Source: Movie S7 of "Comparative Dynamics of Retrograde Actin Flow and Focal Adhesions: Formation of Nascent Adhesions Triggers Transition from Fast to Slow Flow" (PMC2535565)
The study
The authors film cultured cells spreading on a substrate and ask how focal adhesions relate to the flow of the actin network away from the cell edge. Earlier work had described two zones of flow: the lamellipodium (peripheral, faster) and the lamellum (further in, slower).

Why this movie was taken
It is a zoomed view of the periphery of one spreading, untreated REF-52 rat fibroblast expressing YFP-paxillin, to follow adhesions and flow together. It is a single merged panel. Gray is enhanced phase contrast, showing differences in density and texture of the peripheral cytoplasm, including actin structures; red is YFP-paxillin, a marker of adhesion sites. Phase contrast images are 5 s apart and fluorescence images 20 s apart, so red is sampled less often than gray. Total 5 min; field of view 12.6 × 8.7 µm (312 × 214 pixels, about 0.04 µm per pixel). No clock or scale bar is evident in the two frames seen.

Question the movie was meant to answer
How do paxillin-marked adhesions, the boundary between the two flow zones and the cell edge behave over time relative to one another during spreading?

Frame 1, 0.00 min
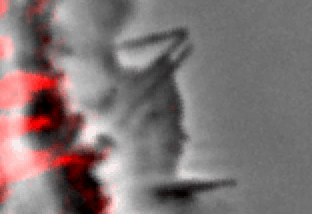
This is the advancing margin of a spreading fibroblast, where actin assembly and adhesion divide the work. In such cells, actin polymerizes against the membrane of the thin lamellipodium; the part of that growth not converted into protrusion moves rearward as retrograde flow. Further in, the lamellum's network moves more slowly, pulled by myosin II. Focal adhesions link actin through integrins to the substrate, and paxillin is one of their scaffold proteins. The movie asks whether adhesions mark, or perhaps set, the place where fast flow becomes slow, and how that place follows the edge.

At the start, the cell has a thin peripheral sheet crossed by oblique dark ribs, probably actin bundles, some continuing into filopodium-like spikes; the longest reaches about 2 µm beyond the edge. Near two converging spikes the margin is concave. Paxillin is concentrated behind this sheet, in thicker, uneven cytoplasm, with elongated patches pointing outward that look like established adhesions. The foremost clear signal lies roughly 3 µm behind the edge, and only isolated faint specks, indistinguishable from noise, lie ahead. The change in texture near the paxillin front is a candidate lamellipodium–lamellum boundary, but one frame cannot show flow, so neither speed nor protrusion can yet be judged.

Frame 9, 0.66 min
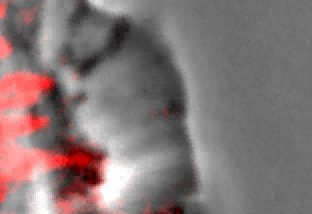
The fibroblast is protruding while its lamellipodial actin streams rearward past adhesions that hold still. The sheet fills the concave gap between spikes, and the margin becomes a smooth convex arc. It gains roughly 2 µm in the gap but only about 0.2 µm at its already advanced middle, so protrusion is locally uneven. The converging spikes merge into one thick bundle, which the sheet takes in; its inner end then moves back at very roughly 5 µm/min, probably carried by retrograde flow, though sideways folding may contribute. A small dense structure also drifts inward and slows near the paxillin front, consistent with flow dropping there.

The tips of the main paxillin patches barely shift, as expected if integrins anchor them. Correcting my earlier note, a faint speck recurs in place about 1 µm behind the edge and is now a short row, and new paxillin appears near the sheet's lower corner. These are probably nascent adhesions, still too weak to show whether they redirect flow.

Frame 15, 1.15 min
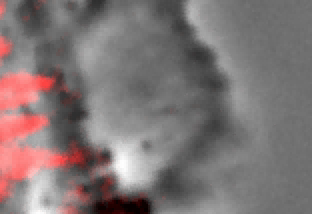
The lamellipodium keeps advancing while its inner border stays with the adhesions, so the fast-flow sheet is widening. The middle of the edge gains about 1.5 µm fairly steadily, roughly 3 µm/min, while texture within the sheet streams inward at about 4–5 µm/min. Behind the tips of the established paxillin patches it creeps at under 1 µm/min. Those tips hardly move, and the dense band just ahead of them stays nearby, probably where the fast network meets the lamellum. That fits adhesions holding the slower network in place, but does not show that they set the boundary.

The merged bundle breaks up and joins the dense cytoplasm near this zone. At the lower flank, a dense fold or ruffle rises, then shrinks back toward the cell body as a thin sheet extends beyond it, probably renewed actin assembly at the membrane.

The faint paxillin row near the old edge weakens to one speck, now about 2 µm behind the margin. It is close to noise, but it recurs at the same site while the edge moves on, so it is more likely a small, substrate-fixed nascent adhesion that has not matured.

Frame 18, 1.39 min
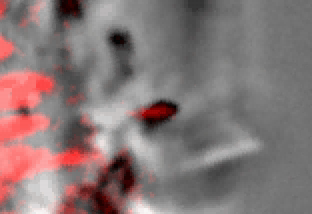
The lamellipodium has built a new adhesion well ahead of the established row, and dense material, probably actin, begins to pile up against it. Within one fluorescence interval (at most 20 s), paxillin goes from a speck to an outward-pointing streak about 2 µm long at the same site. Its outer end lies about 5 µm and its inner end about 3 µm beyond the main older tips, which stay put. The speck was therefore probably a nascent adhesion, which has now recruited scaffold rapidly.

A dense body then grows at the streak's outer end and holds its position, while a small spot nearby drifts inward at roughly 2 µm/min. That is what flow slowed by an integrin–actin clutch would look like, though a local fold could also do it. The old inner border still persists, so the boundary has not clearly jumped forward.

Nearer the margin, a straight ridge lengthens to about 3 µm, probably an actin bundle or fold, and the edge becomes too faint to measure.

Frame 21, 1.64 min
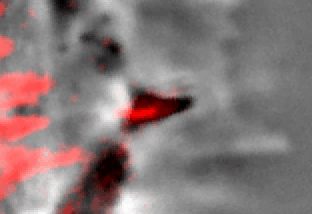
The young adhesion is strengthening while actin probably gathers on it, and the inner border of the lamellipodium may be starting to move out to it. At the one paxillin update, just before 1.56 min, signal at this site brightens, mostly at its inner half, over a similarly dense backdrop. The dense body becomes a wedge, widest toward the cell body, with a tip extending about 0.5 µm outward. That fits rearward-flowing network snagging on an integrin clutch and trailing toward the edge, though a local fold remains possible.

The dense band near the older tips fades, while the clump below condenses in line with the wedge. The spot above slips inward and breaks up, so any new border is incomplete. Faint paxillin specks appear on both flanking clumps.

The ridge nearer the margin swings and its outer end advances about 1 µm, suggesting continued protrusion.

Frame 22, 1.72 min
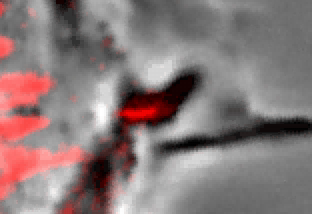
The lamellipodium ahead of the young adhesion reorganizes abruptly, while dense material stays caught on the adhesion. Within 5 s, the dense body gains an oblique arm reaching about 1 µm from its former tip and also covers the adhesion's inner end. Nearby, a straight dense strand about 6 µm long appears and runs out of view. That is probably too fast for new filament growth, so existing actin bundles more likely gathered, or the thin sheet folded, lifted or partly retracted. The smooth area beside the strand may be bare substrate, but the edge is uncertain.

The flanking clumps disperse; the lower one also seems to shift inward by roughly 0.5 µm. Their slippage beside a retained body fits local resistance to flow at the adhesion. A thin dense link now joins it to the lower clump, but any new border remains patchy. Paxillin was not resampled, so adhesion strengthening cannot be judged.

The ridge's earlier advance now looks weaker as evidence of protrusion, since it may have been a moving fold.

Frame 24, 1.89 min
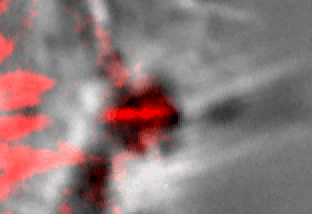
The young adhesion is growing at both ends while the dense material ahead of it draws back and compacts around it. At the new paxillin sample, its bright core has lengthened over about 20 s from roughly 1.5 to 2.7 µm, with the inner and outer ends each extending about half a micrometre. The older tips stay put, so this is local scaffold recruitment, probably along actin under tension, rather than the adhesion sliding.

The oblique arm shortens toward the adhesion by roughly 0.7 µm in 10 s and ends up at its outer tip. Rearward flow stopping at an integrin–actin clutch would do this, though a collapsing ruffle could too. Weak paxillin now also appears on both flanks, making a broken arc through the adhesion; with the dense cluster, this strengthens the case for a new inner border here. However, network just inward of the adhesion still moves at very roughly 2.5 µm/min, so its flow has not yet dropped to the lamellum's speed.

The long strand fades within 5–10 s, so it was more likely a transient fold or lifted flap than gathered actin bundles. The edge remains unclear.

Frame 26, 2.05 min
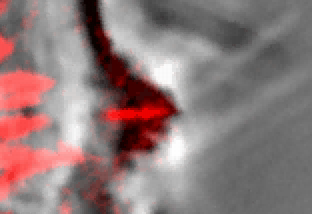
The network ahead of the young adhesion is collapsing onto it and consolidating into a dense arc with the adhesion at its apex. On the upper flank, separate dense pieces become one thick band within about 5 s, running unbroken to the adhesion's outer tip. The band is concave between there and the upper flank, as expected if contractile or flowing actin is held at an integrin clutch and draws inward elsewhere. This strengthens the case that the lamellipodium's inner border has moved to the new adhesion, though only on one side: the lower clump disperses instead.

The oblique strand briefly reappears, joined to the adhesion tip, then vanishes within 5 s while the tip draws back about 0.5 µm. That supports a flap lifting and folding back. The dense outline could therefore also be a retracted cell edge, since the thin material beyond is hard to tell from bare substrate.

Paxillin was not visibly resampled, so adhesion growth cannot be judged.

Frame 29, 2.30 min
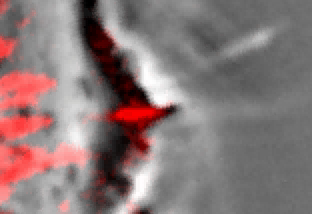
The young adhesion now behaves as a fixed anchor, and network behind the new border has slowed. Along the upper flank, texture between the older tips and the new border flowed inward at about 3–4 µm/min earlier; it now creeps at about 0.6 µm/min, close to the lamellum's speed. This is the strongest sign yet that the flow boundary has moved outward, though pinned dense material dominates that texture.

The border's outer side retreats by roughly half a micrometre just above the adhesion and somewhat more below it, while its pointed tip stays within about 0.3 µm. The wedge thus sharpens into a cusp, as expected if an integrin clutch resists flow or myosin pull that the unanchored flanks yield to.

Paxillin, resampled once between 2.13 and 2.21 min, becomes broader and more uniform, but its bright core shortens from about 2.5 to 2 µm. The adhesion is probably consolidating, although a faint trail of signal appears inward of it. A weak paxillin branch persists on the lower flank, where dense material regathers.

A short straight ridge sharpens well beyond the border; it could be thin lamellipodium, a retraction fibre or a lifted flap.

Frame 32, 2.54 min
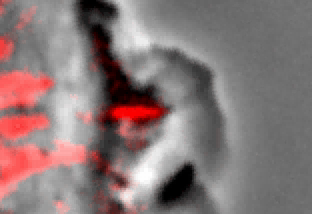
The cell has most likely finished one protrusion–withdrawal cycle and is spreading again from the new adhesion. The tip of the dense border first swings outward as an arm about 1 µm long. By 2.46 min a thin, sharply bounded sheet lies in front of the adhesion, and by 2.54 min its notched margin is a smooth arc, gaining about 0.3 µm outward and 0.7 µm along its upper side in 5 s. Polymerization probably drives this, though unfolding of withdrawn membrane could add to the speed.

Paxillin, resampled by 2.54 min, keeps its bright core at about 2 µm in the same place, while the lower branch weakens. The dense border stays at the adhesion, with about 2.3 µm of sheet ahead and no clear paxillin there, strengthening the case for a relocated flow boundary. A very dense body forming lower down is probably a ruffle.

Correction: the far ridge vanished and smooth, probably bare substrate now lies there, so it was more likely a lifted flap than attached lamellipodium.

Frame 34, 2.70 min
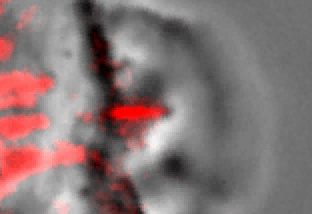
The cell is widening its new sheet, but the sheet is probably lifting off the substrate as it does so. The sheet's dense rim sweeps roughly 0.9 µm outward along the upper side in 10 s and reaches the upper flank, closing the front into one broad arc. Toward the middle the rim hardly advances but blurs and fades, while the border near the adhesion stays sharp. That points to a sheet rising out of focus, or thinning, rather than focus drift. The faint halo spreading beyond it is therefore not a safe measure of protrusion. The dense body lower down shrinks to a softer, rounded spot, consistent with a ruffle unfolding or tilting.

Correction: the dense border does not stay at the adhesion's outer tip. Its wedge there thins, and the remaining band now meets the adhesion's inner end, so actin has probably dispersed or flowed past the clutch. This weakens the case for a flow boundary at the tip. The paxillin streak holds its place but was not evidently resampled, so its continued strength is untested.

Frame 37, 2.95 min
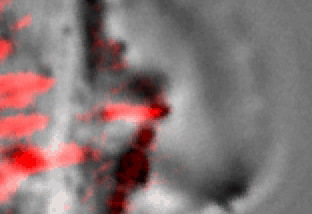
The lamellipodium's dense inner border is rebuilding at the young adhesion's outer tip, about 2.4 µm ahead of its former junction with the adhesion's inner end. A dense cap first condenses above the tip within 5 s; the old band beside the inner end then fades, and by 2.95 min a chain of dense bodies runs from the tip to the lower flank. This stepwise replacement, rather than a smooth slide, fits flowing actin gathering afresh at an integrin clutch, though the nearby ruffle fades meanwhile and may have folded inward to supply the material.

Paxillin, resampled by 2.87 min, holds the streak in place, reaches slightly farther inward and appears weakly on both flanks. Its haze over the dense bodies may be thicker cytoplasm rather than new adhesions. The upper border remains farther in, so relocation is incomplete.

Beyond, the sheet's rim blurs further while a ruffle-like fold darkens at its lower corner, so protrusion is still unmeasurable.

Correction: the border's earlier departure from the tip was temporary, so it weakened the flow-boundary case less than I said.

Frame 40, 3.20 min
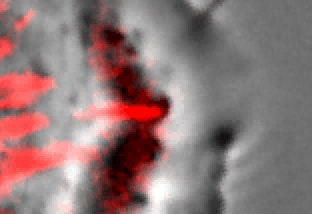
The lamellipodium's dense inner border has now moved out to the young adhesion on both flanks, making it nearly continuous with the adhesion at its apex. Within 5 s the material above the tip condenses and joins the upper pieces. The old upper band then fades as a new one consolidates up to about 1 µm farther out, so replacement rather than sliding again seems likely. The tip stays within about 0.4 µm, as expected if flowing actin piles up at an integrin clutch.

Paxillin, resampled between 3.11 and 3.20 min, broadens and looks strongest in the adhesion's outer half, though dark cytoplasm beneath exaggerates this. Its wider haze along both flanks could mark new small adhesions or just thicker cytoplasm.

Ahead, the sheet is folding back: its dense fold travels about 2 µm along the margin, and a sharp, slightly retracted lower edge emerges about 2 µm beyond the adhesion. Fine streaks outside it may be retraction fibres. This supports lifting and ruffling over sustained protrusion, while the adhesion and border hold.

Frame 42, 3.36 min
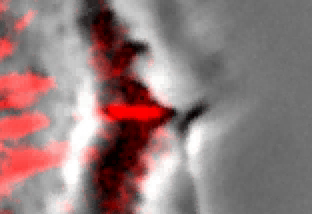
The lamellipodium is withdrawing toward the young adhesion for a second time, and the adhesion again acts as the fixed point. The dense fold on the sheet first stretches into an oblique bar about 1.7 µm long, then shifts roughly 1 µm inward within 5 s, ending just short of the adhesion's outer tip. At over 10 µm/min, that is much faster than the inward drift seen earlier, so the sheet is probably folding or recoiling rather than riding retrograde flow. The lower margin also draws back about 1 µm and bends toward the tip.

The dense border bulges briefly on the lower flank, then retreats about 0.7 µm, while its tip stays within about 0.3 µm, sharpening the cusp. An integrin clutch holding tensed actin would do this.

Paxillin was probably not resampled, since the older patches look identical; the streak's apparent inward lengthening likely comes from darker cytoplasm beneath it.

Correction: the fine streaks vanish as the edge withdraws, so they were probably not retraction fibres.

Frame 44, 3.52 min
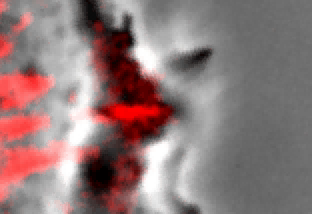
The withdrawn fold ends at the young adhesion, and the lamellipodium's inner border fills out above it while breaking up below. Within 5 s the dense bar joins the adhesion's outer tip as a stub about 0.8 µm long, then softens and fades, perhaps by unfolding or dispersing. On the upper flank, the notch in the border closes and its outer side advances roughly 0.5 µm. On the lower flank, some dense material stays against the adhesion while a separate body moves inward at very roughly 3 µm/min. That contrast fits a clutch retaining nearby actin while unanchored network slips rearward, though dispersal and regathering could look similar.

Paxillin, resampled by 3.52 min, stays in place with a slightly shorter, tapered core, so the adhesion persists without clear growth.

A new fold appears on the upper sheet and shifts about 0.5 µm inward in 5 s, probably ruffling. Correction: the second withdrawal was local, since sheet evidently persists above the adhesion; the diffuse halo ahead of the tip could be renewed protrusion or lifted membrane.

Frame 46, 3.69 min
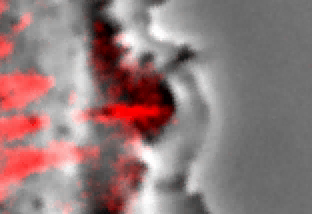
The lamellipodium is re-forming as a sharply bounded sheet around the young adhesion, while the border behind it becomes a compact cap. Within the last 5 s the diffuse halo gives way to a crisp curved margin about 1.3 µm ahead of the adhesion. The margin lies no farther out than the halo did, so lifted membrane probably settled back, with little new protrusion there. The lower margin does gain roughly 0.5 µm.

The dense stub disappears first; then the pointed border rounds out, with a very dense rim advancing about 0.5 µm just above the adhesion tip. The tip itself holds. Meanwhile the upper flank withdraws by roughly 0.5–0.9 µm and the lower dense body disperses. Actin probably gathers at the clutch while neighbouring network slips or disassembles, though refolding of the sheet could also supply material. The upper-sheet fold moves inward at about 4 µm/min, compatible with flow or folding.

Paxillin was not evidently resampled. Correction: the upper border's recent advance was short-lived, so its relocation remains unstable.

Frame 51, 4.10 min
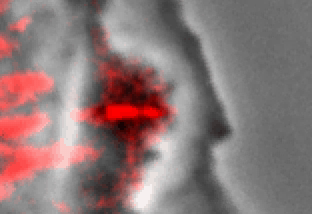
The lamellipodium is protruding again, and the young adhesion stays put as actin-rich material moves in from the sheet. The margin gains about 1.4 µm on the upper flank in 25 s, but only about 0.5 µm ahead of the adhesion, turning the scalloped front into a nearly straight, dense-rimmed edge. Unlike the earlier halos, this advance is stepwise and sharply bounded, so it is better evidence of polymerization-driven protrusion. A short spike forms at the edge by 4.02 min.

While the edge advances, the upper fold moves inward at roughly 4–5 µm/min before fading. The lower rib's inner end reaches the dense border by 3.93 min as its outer part fades. Retrograde flow ending at the border fits both, though refolding cannot be excluded.

The cap softens and the upper band thins, but the dense border's outer limit holds at the adhesion tip. Paxillin, resampled by 3.85 min, remains there with a weaker gap along the streak, perhaps uneven scaffold density. No clear resampling follows, so its later brightness probably reflects the paler backdrop.

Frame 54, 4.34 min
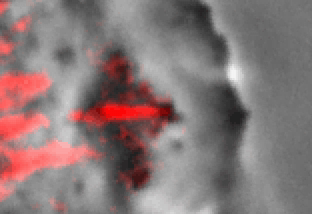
The lamellipodium is still protruding while the young adhesion stays put, so the sheet ahead of it widens from about 1.9 to 2.9 µm in 15 s. The margin advances in sharply bounded steps, fitting continued polymerization. Above and ahead of the adhesion it gains about 1 µm. The notch below the spike gains a similar amount, mostly in the last 5 s, as the sheet fills in around the spike while the spike shifts sideways. That fast final step and the patchy dense rim could include unfolding or ruffling.

Behind it, the dense border first darkens around the adhesion, then thins and draws back on the upper flank by roughly 0.8 µm, while its tip holds, restoring a cusp. This again fits actin retained at a clutch. On the lower flank, a small dense body travels along the border before a larger one condenses there, so not all movement is directly rearward.

Paxillin, resampled by 4.18 min, forms one continuous streak in place. Correction: the gap within it was transient, not a lasting division of the scaffold.

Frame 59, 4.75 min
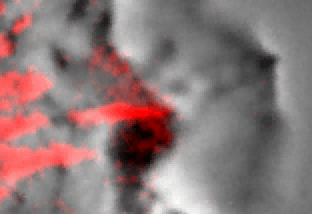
The lamellipodium is advancing strongly while the young adhesion still pins its inner border, so the sheet between them widens from about 2.9 to 4.3 µm in 25 s. A notch in the margin, probably a fold, opens and closes within 10 s. The upper front then gains about 1 µm in three sharply bounded steps over 15 s, fitting sustained polymerization. In the last 5 s, a small spot and an oblique rib within the sheet move inward at roughly 4–5 µm/min as the edge advances, which is what retrograde flow would do, though ruffling could contribute. Behind the adhesion, network creeps inward at under 1 µm/min, so flow differs across it.

Dense material gathers just below the adhesion's outer tip, then suddenly forms a compact body about 2 µm wide as the clump farther down disperses. This is probably actin regathering beside the clutch, since so fast a shift is hard to explain as sliding. The upper border becomes a nearly straight band to the tip.

Paxillin, resampled by 4.51 min, keeps its outer tip, but its inner end now reaches about 1.5 µm farther toward the cell body than at 2.70 min. Adhesions in other cells elongate along actin bundles (PMC3726642). Only isolated specks lie ahead, so no next adhesion is evident.

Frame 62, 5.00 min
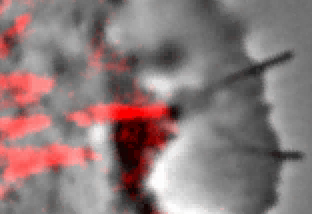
The lamellipodium stops widening and begins to withdraw along most of its front, exposing actin bundles. The upper rib becomes a straight bundle, projecting about 1.3 µm past the margin as a filopodium-like spike. Its tip gains only about 0.4 µm, while the margin beside it draws back by roughly 0.5–1 µm, so retraction of the sheet exposes most of the spike. Its inner end moves inward at very roughly 6 µm/min and reaches the young adhesion, where a compact dense body appears within the last 5 s. Rearward flow ending at a clutch would fit, though folding could contribute. A second spike appears in those same 5 s, probably exposed in the same way; only the lower corner advances.

The upper inner border withdraws, while dense material below the tip spreads along the lower flank. Paxillin, resampled by 4.84 min, stays in place, with no clear new adhesion ahead. Over the movie, the inner border moved out discontinuously to a new adhesion, network behind that adhesion slowed, and the edge cycled ahead of it. This supports adhesions locating the flow boundary, but is not proof of cause.

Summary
In a spreading fibroblast, actin assembly pushes the thin lamellipodium outward while part of the network flows rearward; integrin adhesions can resist that flow through a molecular clutch. At 0.00 min the dense inner border, the candidate lamellipodium–lamellum boundary, lay near established paxillin adhesions. By 1.15 min the edge had advanced while this border stayed, widening the lamellipodium. Between 1.15 and 1.23 min paxillin assembled into a streak about 5 µm (outer end) beyond the older tips. Dense material, probably actin, then gathered there as the sheet ahead folded back (1.64–2.30 min), and network behind the upper flank slowed from about 3–4 to about 0.6 µm/min. A new sheet spread, lifted and withdrew (2.54–3.36 min). The border briefly fell back to the adhesion's inner end (2.70 min), then regathered at its outer tip (2.95–3.20 min). Renewed protrusion from 3.69 min widened the sheet ahead to roughly 4 µm by 4.75 min, before the front drew back slightly. Over 5 min the mid-margin gained about 3.5 µm, while older adhesions and the new outer tip held position.

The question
Answered for how they behave, not for cause. The edge advanced, withdrew and advanced again; adhesions stayed fixed; and the border moved outward in a jump after a new adhesion formed. Flow supports this reading. Behind the older tips, network crept at under 1 µm/min throughout. Between those tips and the new adhesion it moved at about 3–4 µm/min at first, then at about 1 µm/min or less after roughly 3 min, while the sheet ahead still flowed at very roughly 2.5–4.5 µm/min. The sequence is clearest at 1.15 min (old border), 1.23–1.72 min (new adhesion, material gathering), 2.30 and 3.20 min (border at the adhesion) and 4.75–5.00 min (wide sheet ahead of it). Adhesion assembly precedes the upper-flank slowing by nearly a minute, supporting adhesions as boundary sites. However, 2.70 min shows incomplete coupling, the flanks were unstable, folding mimicked flow, and one adhesion without perturbation cannot prove cause.

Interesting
1. The adhesion matured where a faint speck recurred in each of the four preceding fluorescence samples, about 1 µm behind the edge at 0.66 min. In a companion movie, two further adhesions also began near faint specks and later gained dense material. Nascent contacts may mark future boundary sites. Moderate confidence, because the specks are near noise. TIRF imaging of paxillin and integrin across many events would test this.

2. The streak lengthened inward, from about 2.2 µm at 2.70 min to roughly 4 µm at 5.00 min, while its outer tip held. Scaffold may add along an actin bundle toward the cell body; in U2OS cells adhesions elongate along such bundles and need myosin activity sufficient for flow (PMC3726642). Moderate confidence, since the new part lies over pale cytoplasm but is faint. Imaging actin and paxillin with and without the myosin inhibitor blebbistatin, plus photobleaching, would test it.

3. Withdrawing folds stopped at the adhesion (1.89, 3.52 min), and at 5.00 min a spike's bundle ended there. The adhesion may limit retraction and anchor filopodial actin. Moderate confidence for the first, low for the second. Laser-cutting the bundle, or locally inactivating talin while tracking actin speckles, would test both.

